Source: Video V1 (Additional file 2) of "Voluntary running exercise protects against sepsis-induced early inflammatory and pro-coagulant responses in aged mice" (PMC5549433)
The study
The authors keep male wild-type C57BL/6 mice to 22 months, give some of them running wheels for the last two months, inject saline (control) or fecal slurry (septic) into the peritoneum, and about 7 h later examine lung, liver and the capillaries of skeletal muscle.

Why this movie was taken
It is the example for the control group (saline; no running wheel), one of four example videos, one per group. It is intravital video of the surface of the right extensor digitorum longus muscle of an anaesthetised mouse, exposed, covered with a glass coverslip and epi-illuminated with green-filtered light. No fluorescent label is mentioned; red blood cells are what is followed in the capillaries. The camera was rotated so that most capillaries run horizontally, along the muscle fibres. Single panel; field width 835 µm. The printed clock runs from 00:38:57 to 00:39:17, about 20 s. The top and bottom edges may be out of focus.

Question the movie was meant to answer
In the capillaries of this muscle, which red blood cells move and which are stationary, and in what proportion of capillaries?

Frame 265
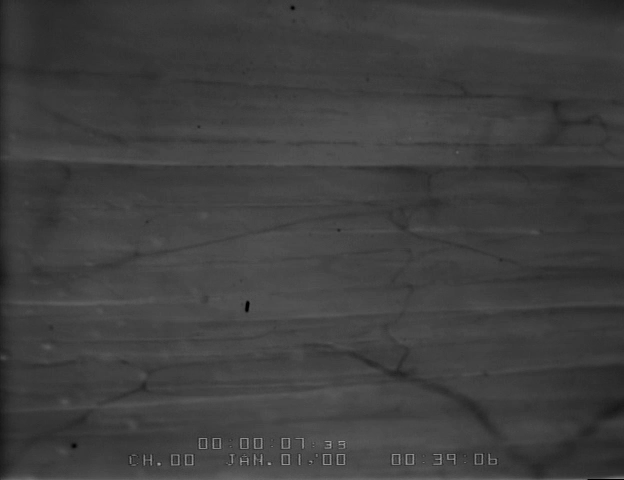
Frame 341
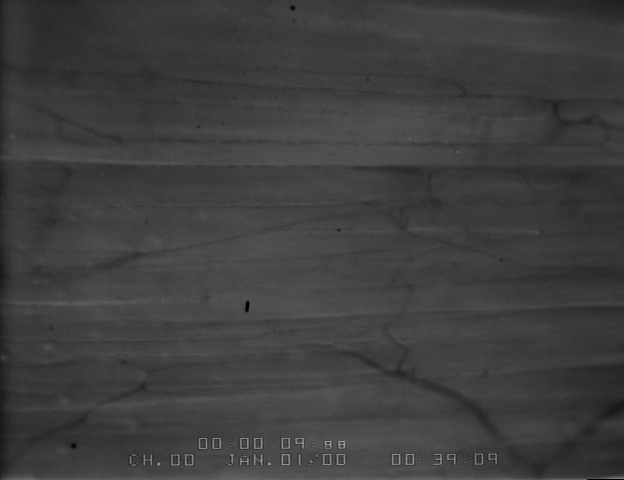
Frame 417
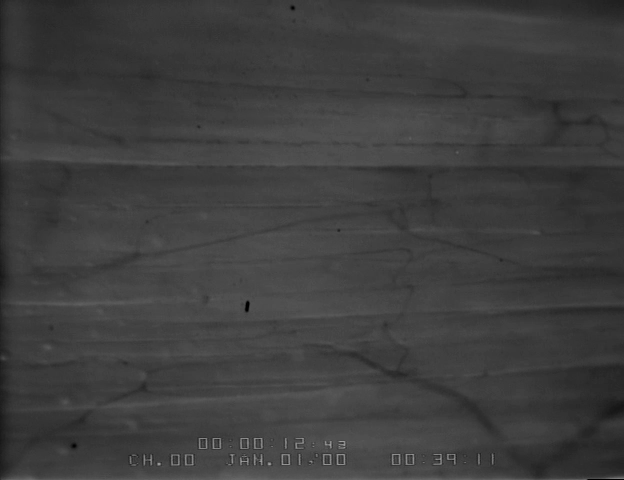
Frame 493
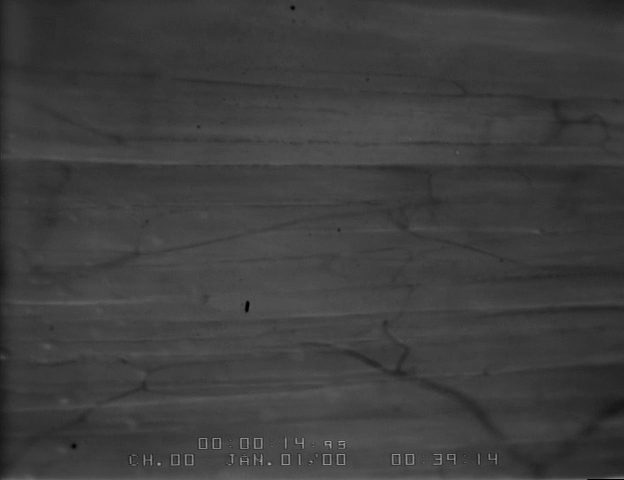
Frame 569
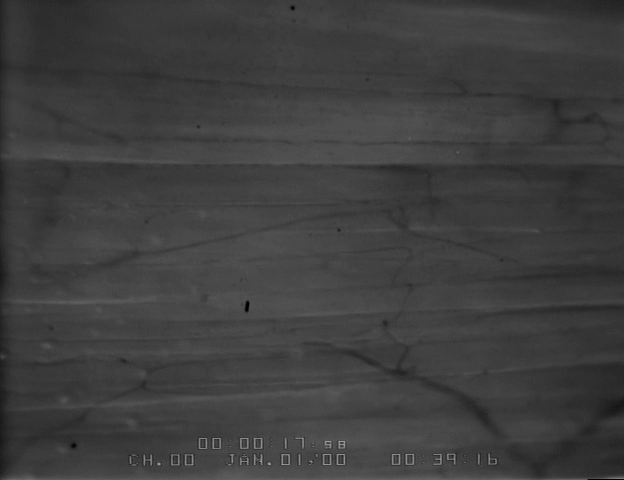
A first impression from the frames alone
Two capillaries on a probable common feed slow and surge together, about 7 s apart, while a mid-field capillary stays steady. From the notes' tracking, both upper capillaries nearly stall around frame 297, surge around frame 357 and slow again around frame 510. The mid-field capillary holds about 175-225 µm/s throughout. Shared timing and sparing of the other stream argue for a cause upstream in a common feed and against a local plug or a change in systemic pressure. Vasomotion in a terminal arteriole is an inference: no constriction is visible and two slow phases do not establish a rhythm. It also matters for scoring, because a control capillary that almost stops for about a second could be called stopped in a shorter clip.

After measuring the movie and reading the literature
Some muscle capillaries slow together, neighbours stay steady
In one 20-second movie of a non-septic old mouse's muscle, 9 of the 15 capillaries that could be measured slowed and surged at the same moments, one of them briefly stopping, while 6 others barely followed; a rhythmically tightening small artery out of view could cause this, but no such tightening was seen.

The decisive evidence for a cause is missing: no feeding arteriole is in focus, no pressure was recorded, and the widths of the visible vessels do not follow the flow. What follows is firm on red cell motion and tentative on why.

The first reader's observation holds. In the two long upper capillaries red cells slow near frames 291 and 508 and surge near 350: one between 28 and 146 um/s, the other between 3 and 88. Near its supply the second is almost stationary for 0.83 and 1.03 s. The mid-field capillary stays between about 190 and 240 um/s, and a positive control shows that a swing of the same size would have been detected.

Counting every usable capillary changes the picture. Nine of 15 share the slow phases and surge (deep/surge speed ratio 0.07-0.58) and six do not (0.90-1.06), with none between. So the event is not limited to the two upper capillaries, nor does it cover the whole field. Flow direction only suggests the groups: 7 of 9 leftward capillaries swing and 2 of 6 rightward ones (p 0.14). "7 s apart" skips a shallower slow phase near frame 413; peaks are 3.2-4.1 s apart. Before frame 205 the upper capillary is almost steady and four of the other eight swinging capillaries show no match with it, which speaks against one simple common feed.

Rhythmic tone in one or more arterioles out of view is the best explanation (about 60%): groups in step, spared neighbours, a later change downstream within one capillary, and a rate close to published arteriolar rhythms. A pressure or sympathetic oscillation passed on unequally remains possible (about 28%). Breathing, drift and splicing are unlikely.

None of the other three movies shows shared swings; the septic one could not be tested. The exercised control has one capillary stopping alone beside a moving neighbour, so a brief stop is not specific to this pattern.

The source paper scores capillaries as moving or stationary and does not report these swings in its text, Fig. 5 or Figure S1. It counted live for one minute, so stops of about a second should not inflate its plugging values. Arteriolar rhythms that intermittently stop capillaries are published for hamster muscle, and slower oscillations for septic rat EDL with steadier controls. What remains new is one counted example, in one field of one non-septic aged mouse.

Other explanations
1. Systemic or regional pressure/sympathetic oscillation, perhaps passed on selectively by different arterioles: about 28%. For: swinging vessels of both flow directions; weak in-phase changes in F and Gr. Against: 6 of 15 keep a ratio of 0.90-1.06 while B falls to 0.07. No pressure record, so not excluded.
2. Venous back-pressure: about 5%. H swings and F does not although both run towards the winding vessel (junctions read by eye).
3. Breathing, muscle movement, coverslip: about 3%. A vs breathing amplitude r 0.15, vs slow displacement -0.01. A vs field brightness r -0.49 is unexplained.
4. Independent local plugs: about 3%. Against: nine vessels in step, no lodged cell seen. Isolated stops do occur in the control + exercise movie.
5. Artefact: about 1%. No duplicates; a stationary fibre edge reads a median of 0.8 um/s, although its 95th percentile of 88 shows occasional tracker failure; adjacent vessels differ at the same moments.

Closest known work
Nearest: PMC6345695 (passages opened), hamster skeletal muscle: arteriolar vasomotion, 0.22 +/- 0.03 Hz in order 2 vessels, full constriction making capillary perfusion intermittent. Same kind of event and rate; differs in species, preparation, and in measuring the arteriole, which this movie cannot. It also cites Delashaw and Duling: one terminal arteriole supplies groups of 12-20 parallel capillaries.
PMC9012880 (passages opened), rat EDL with fecal peritonitis: oscillating capillary flow at about 2 cycles/min in sepsis, not readily observed in controls, which varied second to second; intermittent = stopped > 3 s. Here a saline control shows faster swings.
PMC7064932 (passages opened), rat EDL baseline: about 10% intermittent, 5% stopped capillaries. PMC8087980 (passages opened): non-flowing defined as >= 10 s. PMC4188025 (search abstract only): mouse ear arteriole vasomotion.
Left as new: only the count in one field of a non-septic aged mouse.

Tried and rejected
Grouping by flow direction: not significant once leftward O and M were counted. Direct proof by diameter: negative. Tree darkness tracked A (r 0.79) without width, and adjacent sections disagreed, so not used. First slant-stack speeds had false zeros at plasma gaps. Shared change in the septic + exercise movie: an effect of its shifted opening frames. Breathing and displacement as cause. A 7 s rhythm: middle trough. Scoring bias in the published counts: 1 min live count. A check returned no output and was rerun as a check.

